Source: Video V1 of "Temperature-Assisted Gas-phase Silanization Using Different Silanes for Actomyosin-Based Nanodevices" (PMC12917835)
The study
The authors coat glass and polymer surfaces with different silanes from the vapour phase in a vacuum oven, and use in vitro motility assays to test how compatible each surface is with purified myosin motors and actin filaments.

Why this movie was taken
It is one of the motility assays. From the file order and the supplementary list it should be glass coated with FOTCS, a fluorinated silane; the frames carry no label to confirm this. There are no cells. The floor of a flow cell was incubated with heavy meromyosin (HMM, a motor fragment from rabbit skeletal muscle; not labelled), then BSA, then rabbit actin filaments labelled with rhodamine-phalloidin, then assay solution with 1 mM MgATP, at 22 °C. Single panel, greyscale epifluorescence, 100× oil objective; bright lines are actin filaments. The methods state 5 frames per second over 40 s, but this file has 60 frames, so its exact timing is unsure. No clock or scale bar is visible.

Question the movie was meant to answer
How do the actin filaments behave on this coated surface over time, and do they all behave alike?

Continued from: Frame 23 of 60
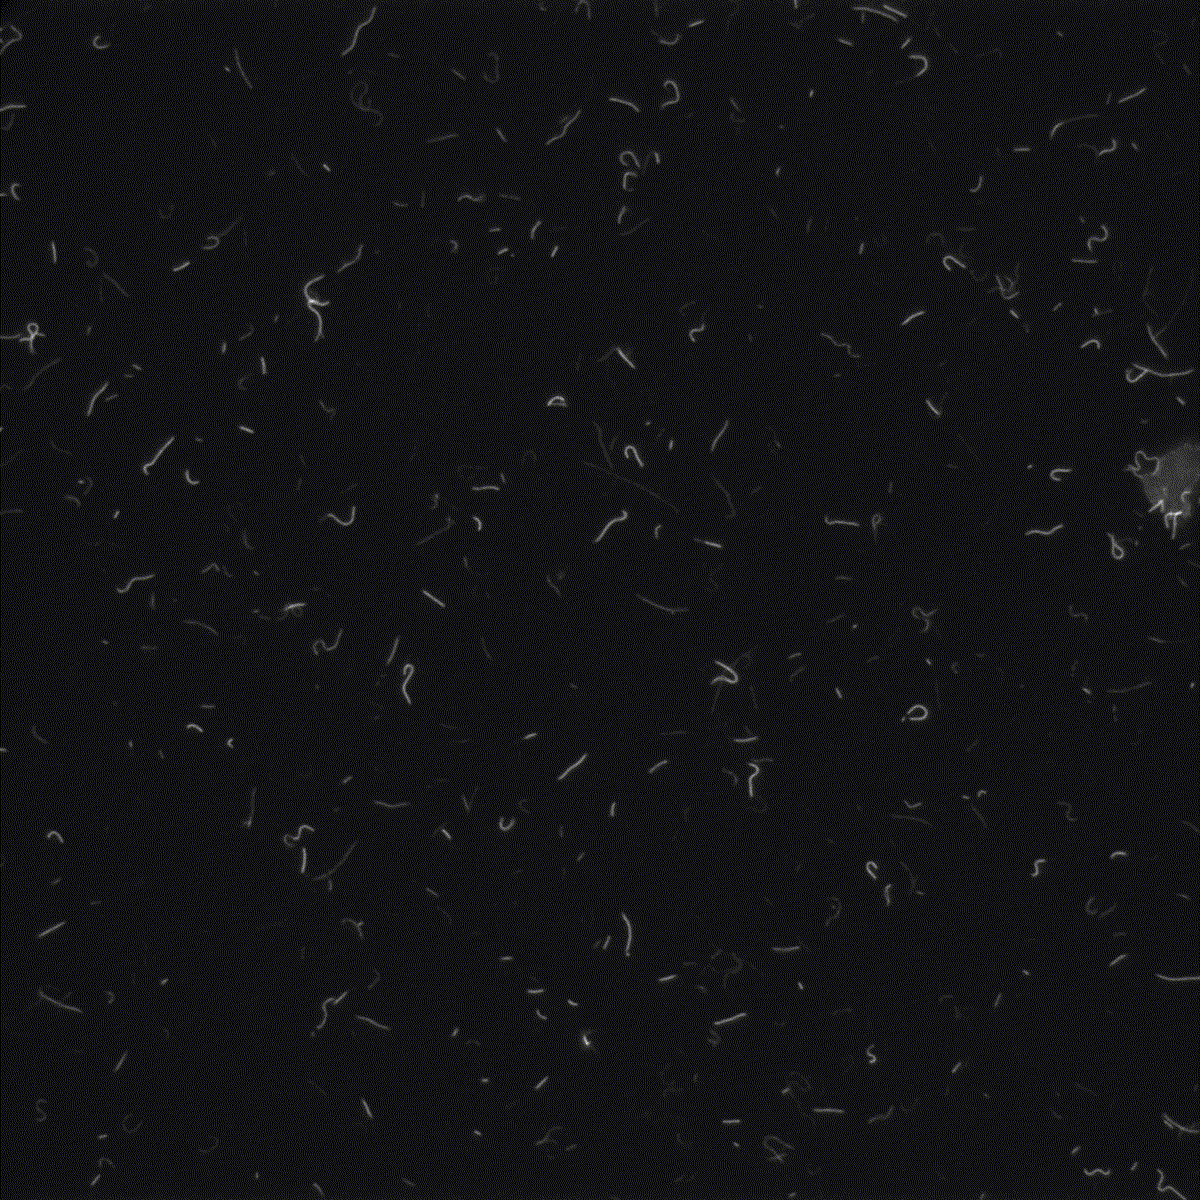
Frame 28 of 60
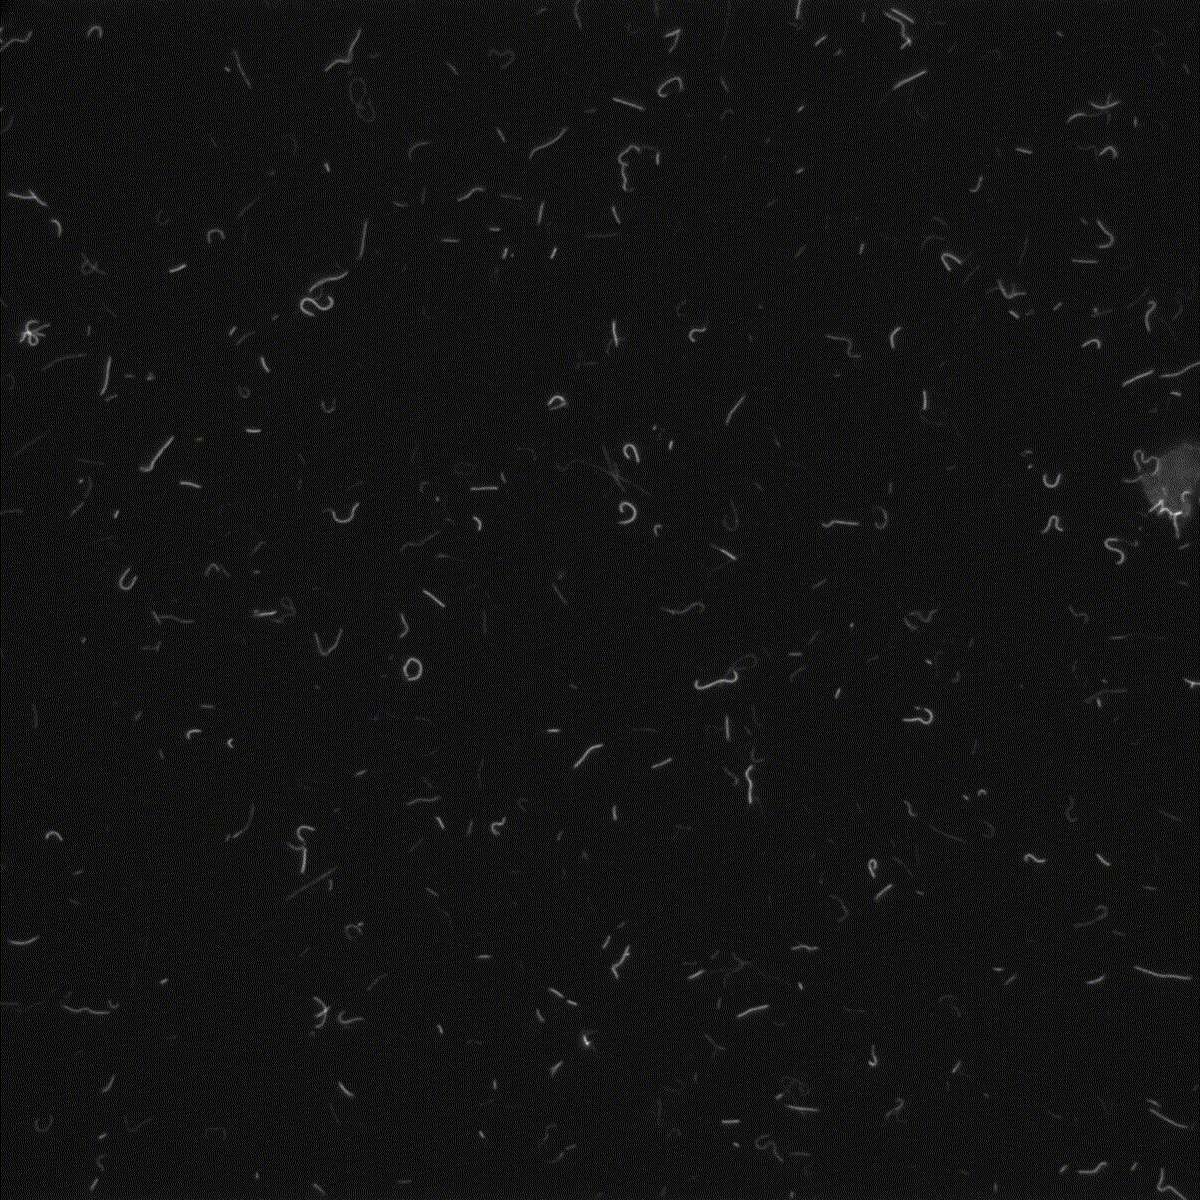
HMM keeps propelling most filaments, and two sharp hooks from the last interval have now wound their own rears into them. One bright filament draws its tail in until front and rear nearly meet in a ring, and another shortens to a compact C. The ring is rounder and wider than the narrow crook it came from. That makes a front simply held in place less likely, and a tip still advancing along a curved course more likely, though I cannot see whether the ring rotates.

Other tips steer out of their turns: a hooked filament sends its front away and is now gently curved, and a closed loop opens and extends a tail. The loop beside the aggregate relaxes into an S without leaving, so it is probably still held at some point.

The longer slider that lost headway near the aggregate shows a blocked front most clearly. Its front stays where it stopped, its rear keeps coming up, and its body buckles into a narrow arch, as expected if heads along it push against a pinned tip.

The straight filament and the L's long arm remain fixed, but the L's short arm flattens and dips toward the other side, so that end is free to be pushed.

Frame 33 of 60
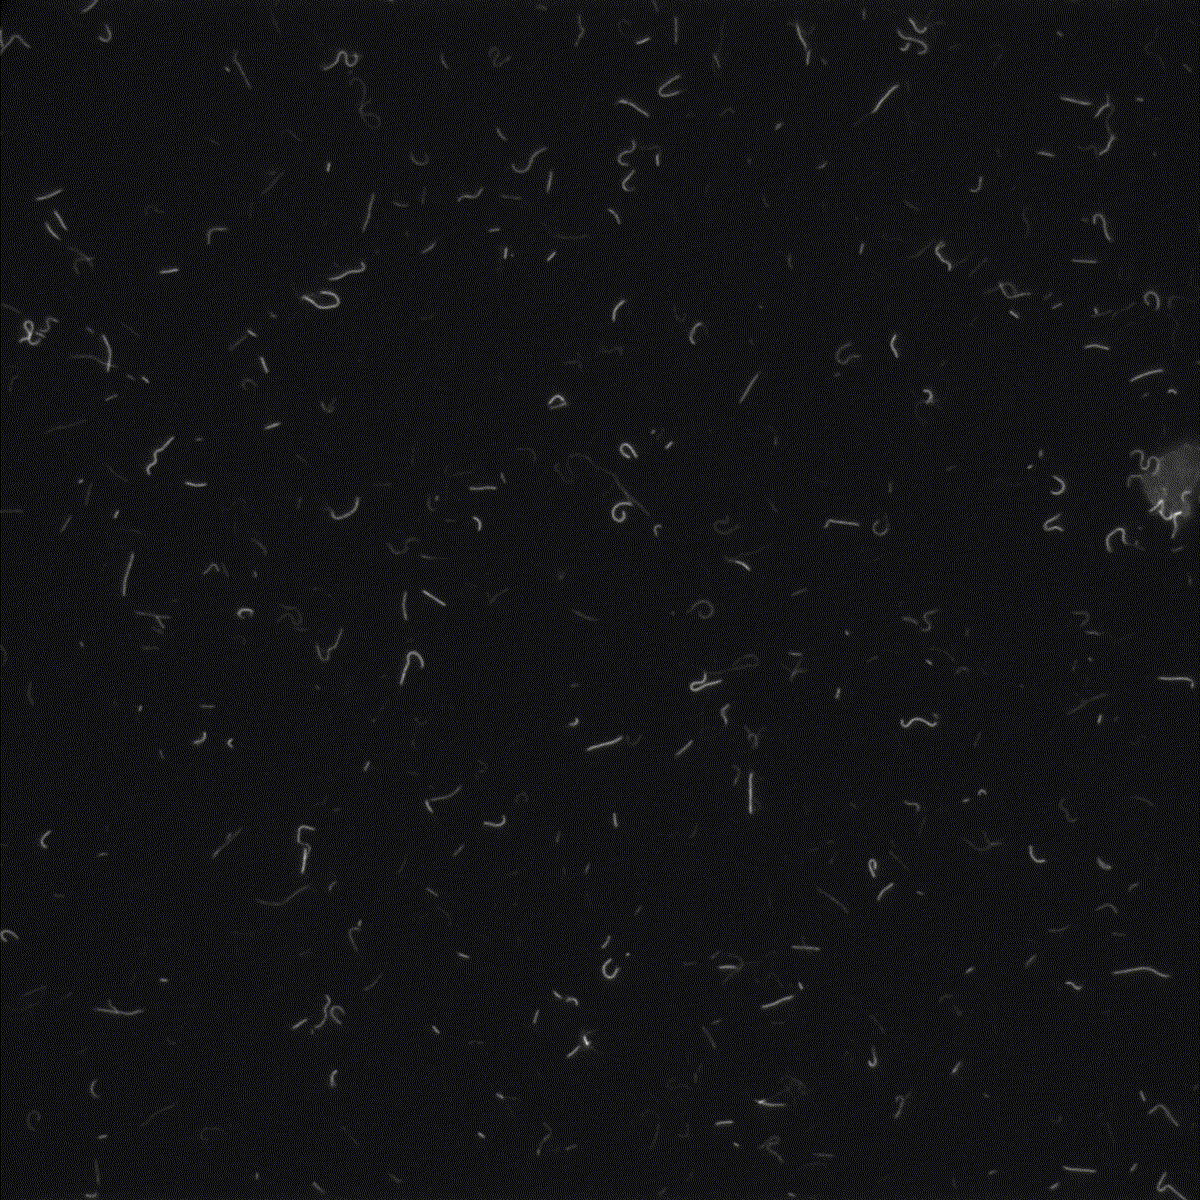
HMM keeps driving the filaments, and both coils from the last interval now unwind. The bright ring opens step by step: one end runs out as a straight leg while the other recedes around the curve, as expected if the leading tip has left the circle and the body is following. This supports a travelling tip over a permanently held front. The compact C has likewise become almost straight.

New turns replace them. One slider curls its front into a tight loop against its own body while its rear draws in and straightens, and another winds into an almost closed ring. Two short filaments overlap, then separate, again arguing against crosslinking. A bright, serpentine strand near the top also resolves into two curved filaments; they were separate before they touched, so this is a parting rather than a break.

The slider that buckled near the aggregate folds over from side to side without leaving its spot. Simulations of filaments pinned at one end over working motors show such rotation and beating (PMC12056559).

The straight filament persists, the L's short arm now points to the opposite side of its fixed long arm, and several filaments remain at the aggregate. Lasting attachment still coexists with robust motility.

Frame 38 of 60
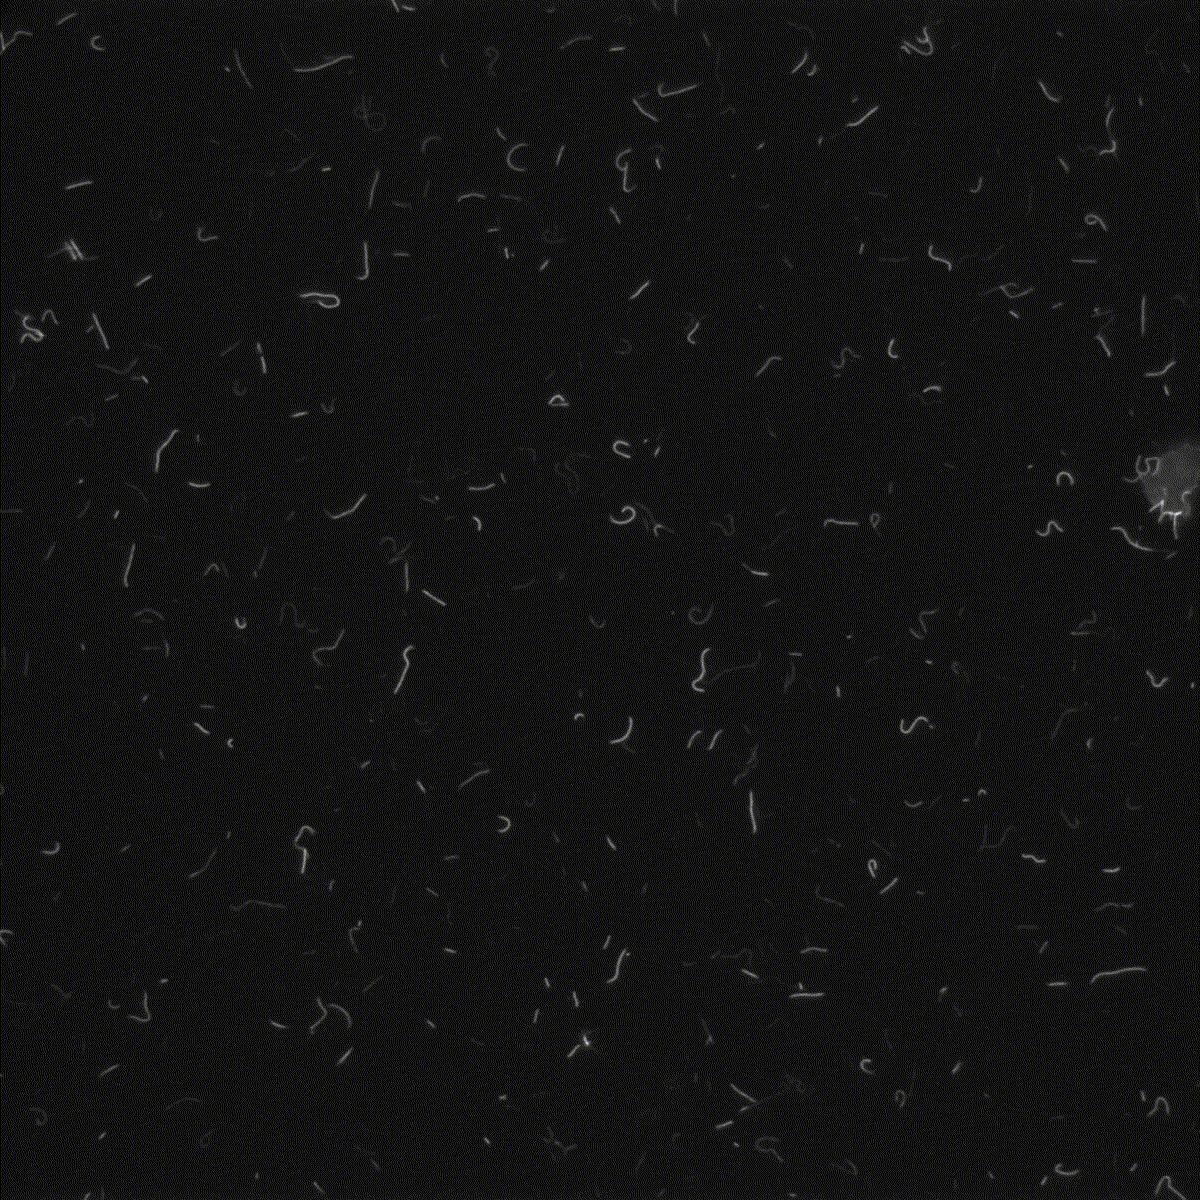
HMM now drives two short filaments in opposite directions over almost the same patch: one moves down and the other up until they lie side by side. This fits direction being set by each filament's own polarity. HMM heads are known to swivel on flexible necks, so a randomly adsorbed layer can serve both directions.

Unwinding dominates among the bent filaments. The tight loop from last time opens into an S, a C near the bottom runs out into a gentle S, and a bright serpentine strand straightens into a long arc. A travelling tip that steers out of its turn would do this. New turns still form, as one straight slider bends its front into a J.

Beside the aggregate, the filament that has curled and uncurled on one spot since it arrived now runs out into a long, gentle curve. A hold that lasted many turns has probably given way, so even prolonged capture can be reversible. The buckled slider nearby keeps reshaping in place.

The two curved filaments near the top touch again. The straight filament and the L's long arm remain fixed, with the short arm still bent to its new side.

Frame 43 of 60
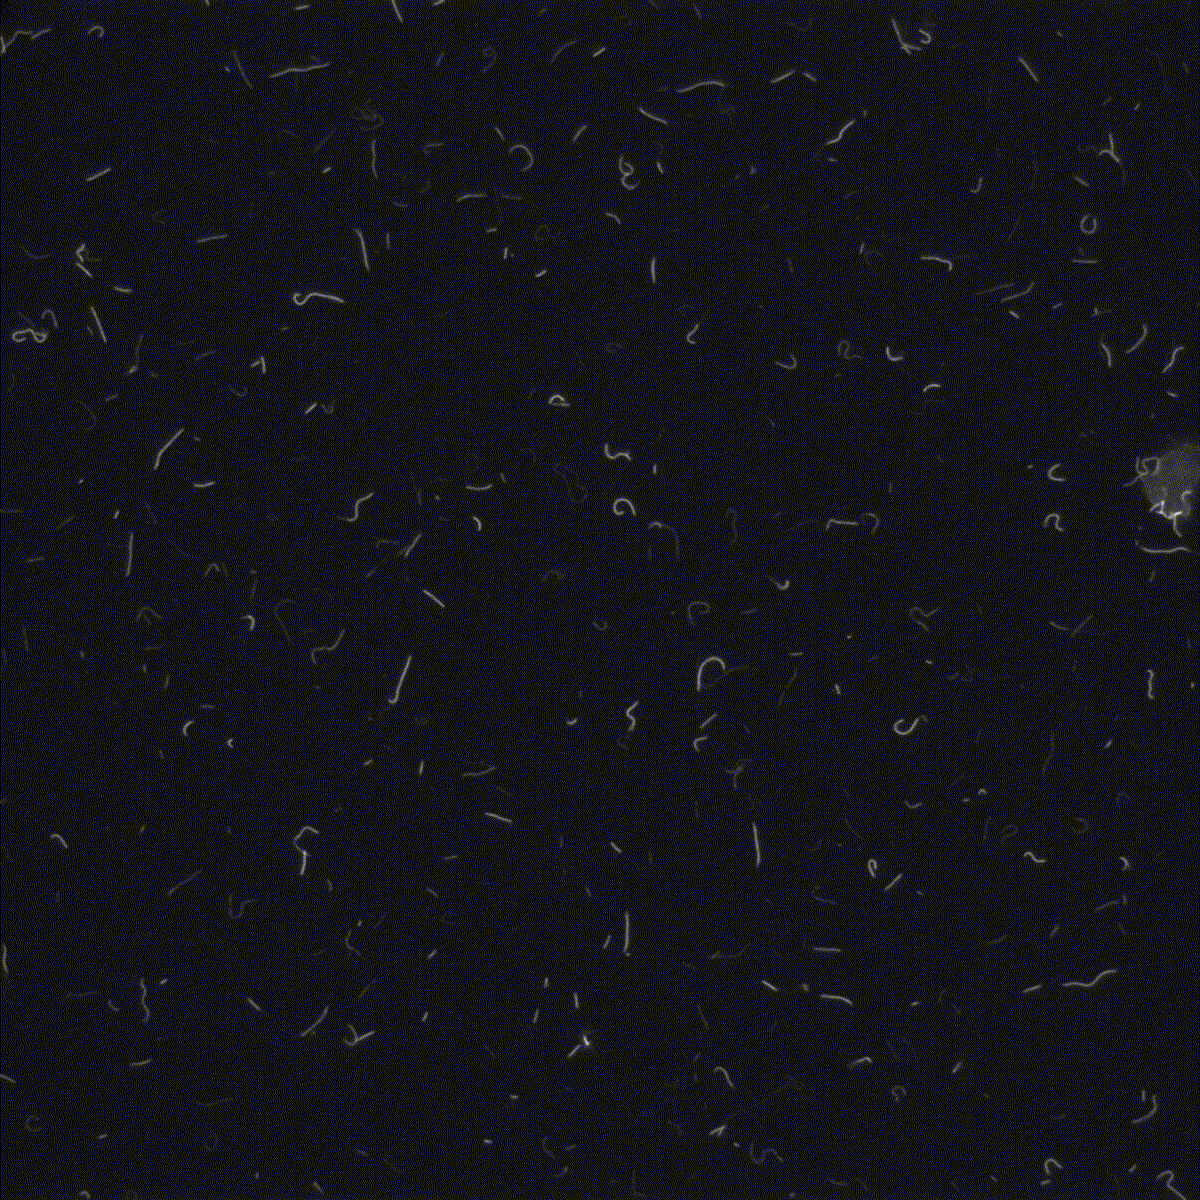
HMM sliding continues, and this interval shows both free steering and what looks like a blocked front. A bright filament in the middle of the field draws the hook out of its rear while its upper end bends over into a broad arch, so one body loses an old turn and gains a new one as it travels. A hairpin left of centre does the same, its straight stretch running forward into a new hook. The faint strand crossing the arching filament keeps sliding too, drawing its outer end in toward and beneath the arch, so contact does not stop either of them.

A nearby J-shaped filament behaves differently: its rear is drawn up while its upper end gains little ground, and the body crumples into a zigzag. Heads behind are probably compressing it against a held front.

The long filament released beside the aggregate straightens and slides along the aggregate's lower edge, so its capture did not end its ability to move. Two other sliders nearby are still confined to their spots, and some distance away a hook closes into a ring. The straight filament and the L's long arm still have not moved.

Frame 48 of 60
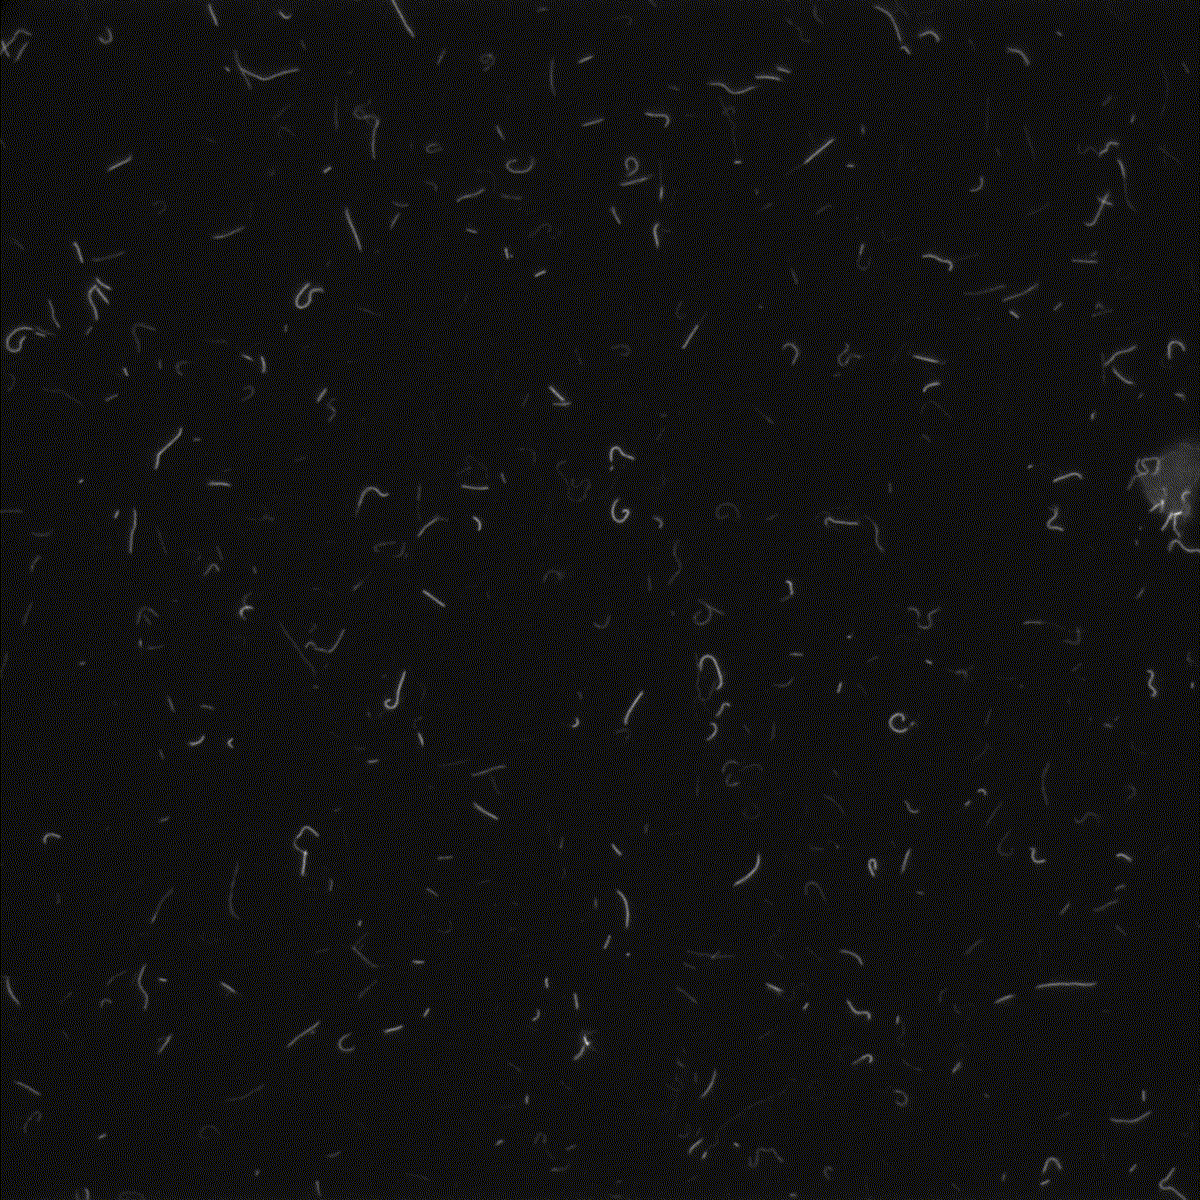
HMM keeps most filaments sliding, and the crumpled filament from the last interval now recovers. Its zigzag opens progressively into a nearly straight rod while its upper end regains some ground. This supports a temporary hold on its front: once that hold gave way, the stiff filament could straighten and working heads could carry it on.

The arching filament shows path-following clearly. Its bend stays at almost the same place while its rear leg is drawn up and its front runs down the other side, so the filament turns back on itself without being blocked. Another long filament draws its straight tail into a hook, winding into a compact loop, while a J near the middle deepens its hook.

Among the captured filaments near the aggregate, a C nearly straightens yet hardly leaves its spot, the other keeps folding in place, and the released filament skirting the lower edge slides partly out of view. Farther off, the ring opens into an extended filament. The straight filament and the L's long arm remain fixed, so brief holds and lasting attachments still coexist on this surface.

